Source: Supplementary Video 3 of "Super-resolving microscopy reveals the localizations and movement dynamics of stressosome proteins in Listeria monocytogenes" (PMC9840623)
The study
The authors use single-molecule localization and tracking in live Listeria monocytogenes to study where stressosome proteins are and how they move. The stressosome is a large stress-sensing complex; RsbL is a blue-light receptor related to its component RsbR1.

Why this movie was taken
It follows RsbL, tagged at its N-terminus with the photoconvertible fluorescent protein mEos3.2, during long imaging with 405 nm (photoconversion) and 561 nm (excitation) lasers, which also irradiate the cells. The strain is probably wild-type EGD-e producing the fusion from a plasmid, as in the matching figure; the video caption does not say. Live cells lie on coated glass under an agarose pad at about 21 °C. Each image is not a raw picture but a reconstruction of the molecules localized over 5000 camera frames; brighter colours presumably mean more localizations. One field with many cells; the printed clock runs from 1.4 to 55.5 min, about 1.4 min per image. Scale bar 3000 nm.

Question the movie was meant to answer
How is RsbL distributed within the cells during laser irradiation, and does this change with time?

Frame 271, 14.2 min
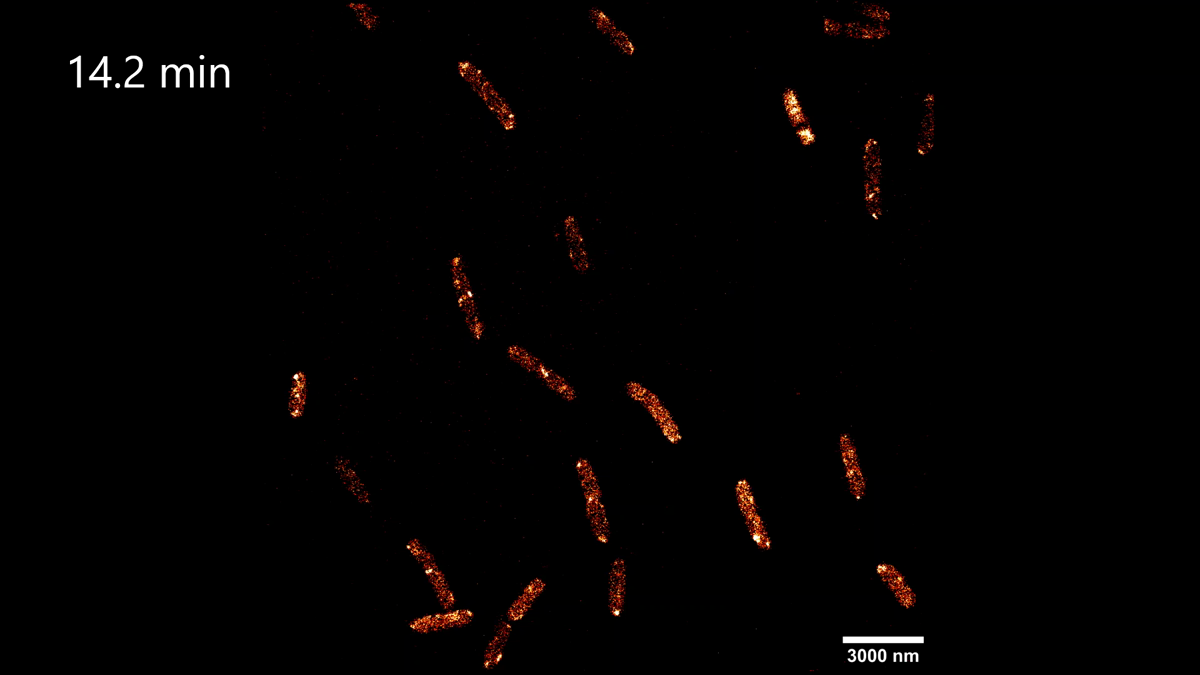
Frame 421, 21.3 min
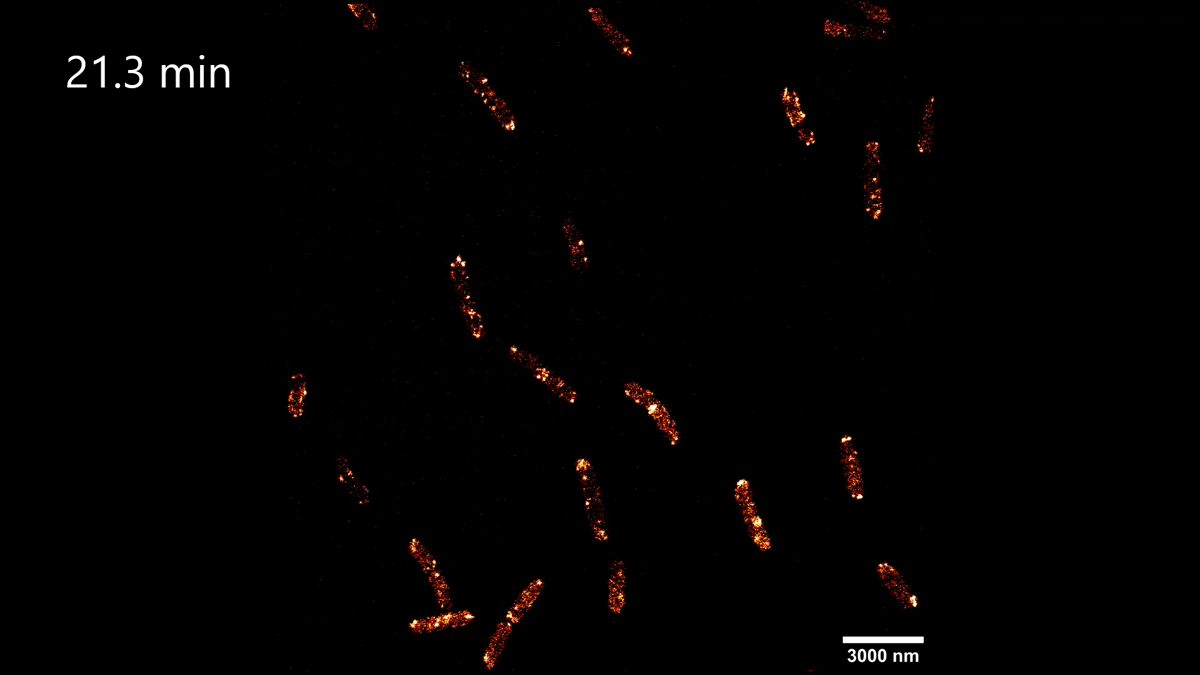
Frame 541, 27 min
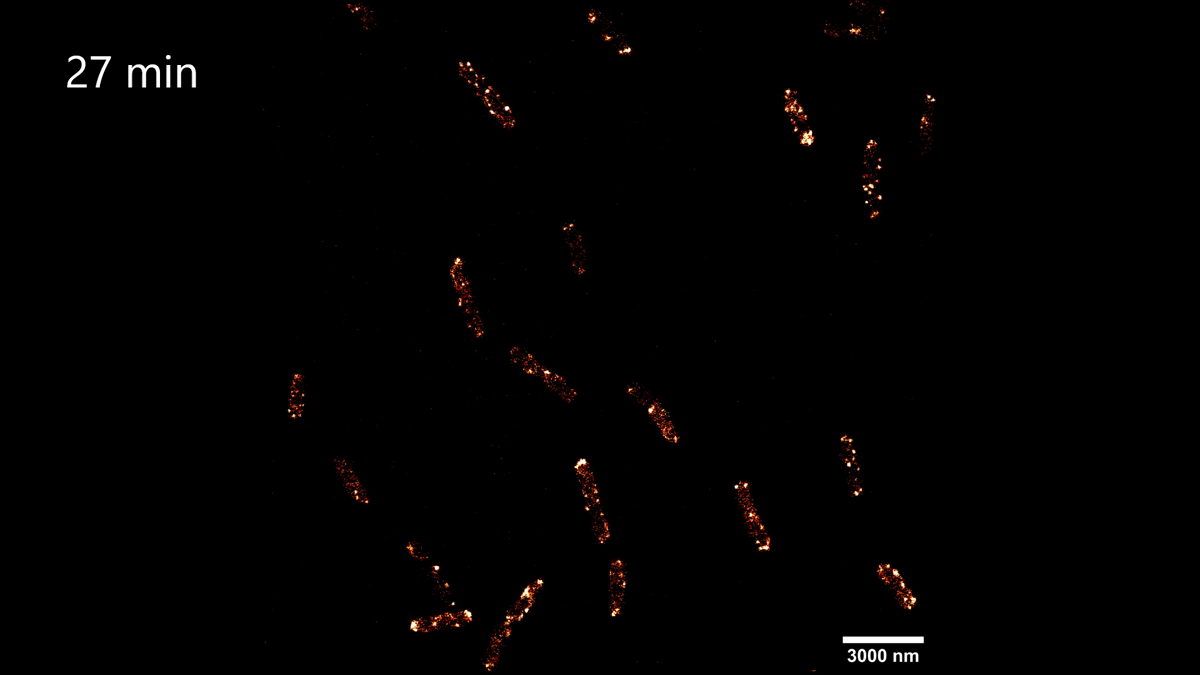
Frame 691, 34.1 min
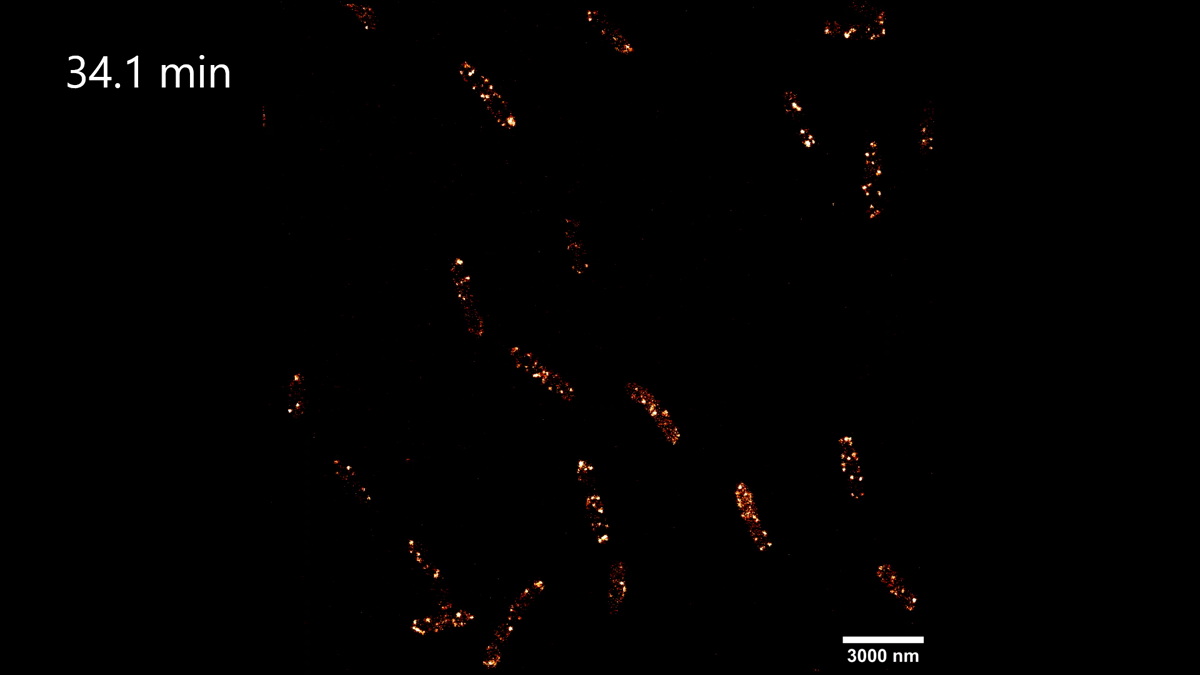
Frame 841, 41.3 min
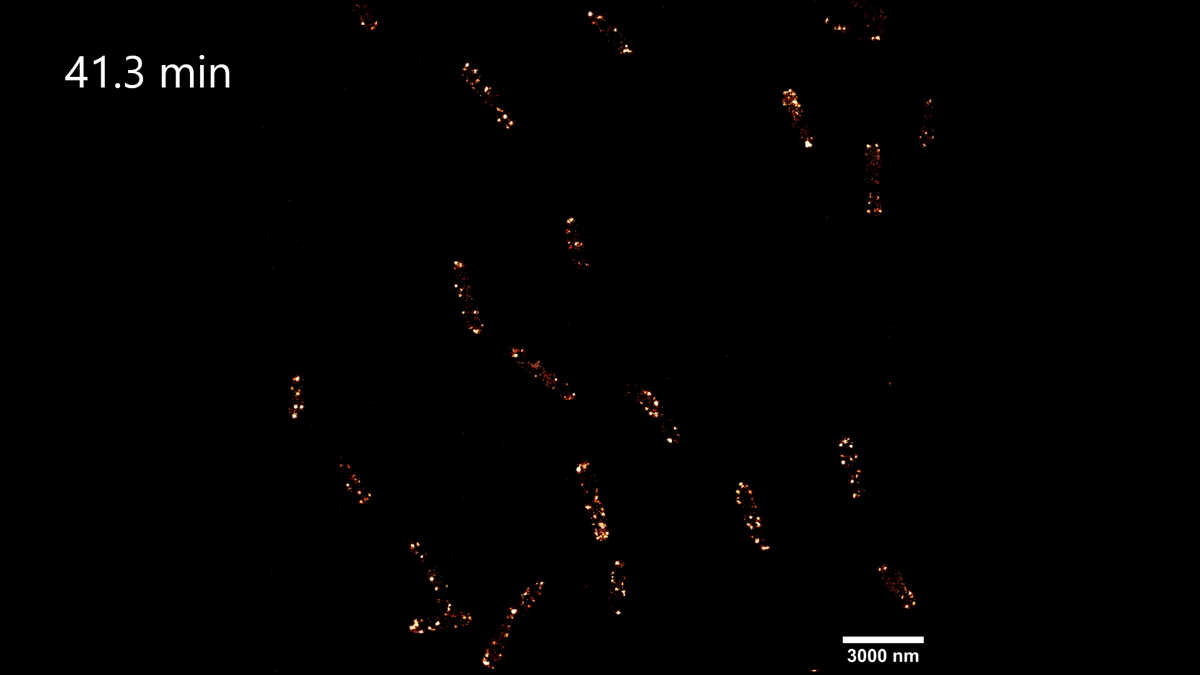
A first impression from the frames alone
RsbL spots multiply after a delay and then hold a plateau while total RsbL signal falls. Seen: RsbL fills the rods at first. The notes count about ten dense spots per image in twelve less dense rods in the first 8.5 min, then 30 to 43 between 18.5 and 41.3 min, while total signal in those rods roughly halves. Spots therefore rise as localizations fall, mainly between about 12 and 20 min. Known: a molecule held still piles its localizations into one spot, whereas a mobile one scatters them. Inference: the fraction of RsbL in slow or immobile states probably grows. Possible causes are light-activated RsbL joining stressosomes, aggregation of damaged protein, or a general slowing of the cytoplasm as irradiated cells lose energy. The last would slow large particles without any specific assembly. The delay fits an accumulated dose better than an immediate response to light. Alternatives are longer mEos3.2 on-times or more blinking late in the run, and better separation of single molecules as emitter density falls.

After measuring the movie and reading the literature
Light-sensor protein gathers into spots during laser imaging
As imaging lasers irradiate these bacteria for an hour, the blue-light sensor RsbL gathers into dense spots, in all 16 cells measured and beyond what thinning of the signal explains, an effect the authors already report and plot as a growing slow fraction.

RsbL is the blue-light receptor of Listeria and a relative of the stressosome protein RsbR1. Each image pools 5000 camera frames, so a mobile molecule paints the cell evenly and a held one piles up.

What cannot be tested here comes first. There are no camera frames to merge blinks or track molecules, and no LOV mutant or unirradiated hour. The cause is therefore open.

The observation holds. In twelve sparser rods, localizations per image fall from about 865 to 410 by 34 min while dense spots rise from 13 to about 35. Raw counts are fragile: three of seven spot settings show no rise, because dense early images contain chance maxima. Random placement at matching density predicts a fall from 12 spots to none, opposite to the data. A clustering measure shown by simulation not to depend on density stays near 0.4-0.5 for 8.5 min, climbs to 1.5 by 31 min, then levels. It rises in all 16 rods measured, twelve sparse and four dense. The start is shallow; a true lag is not proven.

Blinking is the serious rival. Repeats of one stuck molecule should leave little trace in later images, yet covariance at the same place, compared with positions shifted along the cell, rises in 16/16 rods both 1.4 and 11 min apart. My earlier mirrored-cell control was not independent and is withdrawn. The RsbR1 movie is a mixed control: clustering is flat, 4 of 13 rods up, but recurrence 1.4 min apart also rises twofold in 11 of 13, and not at longer lag. Its dose is not stated.

The paper reports this as a main finding: homogeneous RsbL, clusters from about 4.3 min, and a slow fraction growing from a few per cent to about 35% and 60%, not reversed in the dark and flattening in Supplementary Fig. 13 while dose rises linearly. Fig. 6 shows the falling signal. Free RsbL does not slow, which speaks against a general slowing of the cytoplasm. Two results complicate the picture: short PALM/SPT runs already give about 50% slow RsbL, and native-level RsbL shows clusters in short PALM runs.

So a growing slow fraction is supported; photoadduct-driven assembly and damage-driven aggregation both remain open. The fusion is inactive in the ring phenotype, and violet light arrests a related bacterium without its receptor. Left as new are only finer kinetics and foci that partly keep their place, from one field.

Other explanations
1) Falling density resolves singles better, no real clustering: about 0.03. For: lenient spot counts do not rise. Against: null falls to zero spots; corrected measure rises in 16/16 rods. 2) Longer on-times or more blinking late as main cause: about 0.07. For: some spot brightness must be repeats; mEos3.2 blinks (6.48 detections per molecule in another setup); untestable directly here. Against: in-place recurrence minutes apart rises 16-fold at lag 1 and 6-fold at lag 8; same-tag RsbR1 clustering is flat, although its dose is not stated. 3) General cytoplasmic slowing: about 0.05. For: 405 nm light arrests B. subtilis growth; RsbR1 lag-1 recurrence also rises twofold, 11/13 rods. Against: free-fraction D is unchanged or slightly up; RsbR1 clustering is flat. 4) Display rescaling: about 0.02. 5) Drift or focus: drift at most 1.5 px. A fixed asymmetric cell shape cannot be the whole cause: covariance is lost within about 4 px (150 nm).

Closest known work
Nearest: PMC9840623 (opened, the source): same phenomenon and movie, with the slow fraction in 20-min blocks. Left as new: only the 1.4-min kinetics (shallow start, plateau from about 32 min), the density correction and the in-place recurrence. PMC7193368 (opened): 405/445 nm imaging light arrests B. subtilis growth without YtvA or sigma-B; supports a damage rival; no receptor clustering in the passages read. PMC7536177 (opened): mEos3.2 blinking and PALM overcounting; supports the blinking rival; not bacteria. PMC7705745 and PMC8115616 (not opened, search openings only): stressosome protein location in Listeria and mycobacteria.

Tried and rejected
Per-image auto-contrast: suggested by about 600 saturated pixels in most images, but most were the scale bar; off-cell spots keep nearly constant brightness. Mirrored-cell control of a check: withdrawn as independent evidence, because subtracting a symmetric profile pushes the mirrored value below zero by construction; replaced by the axial-shift test. A check's direct lag-1 covariance also rose in 10/13 RsbR1 rods, so recurrence at lag 1 is not specific to RsbL. Raw spot counts alone: not relied on. Literature searches for light-driven foci of YtvA or other bacterial LOV receptors found no closer case.

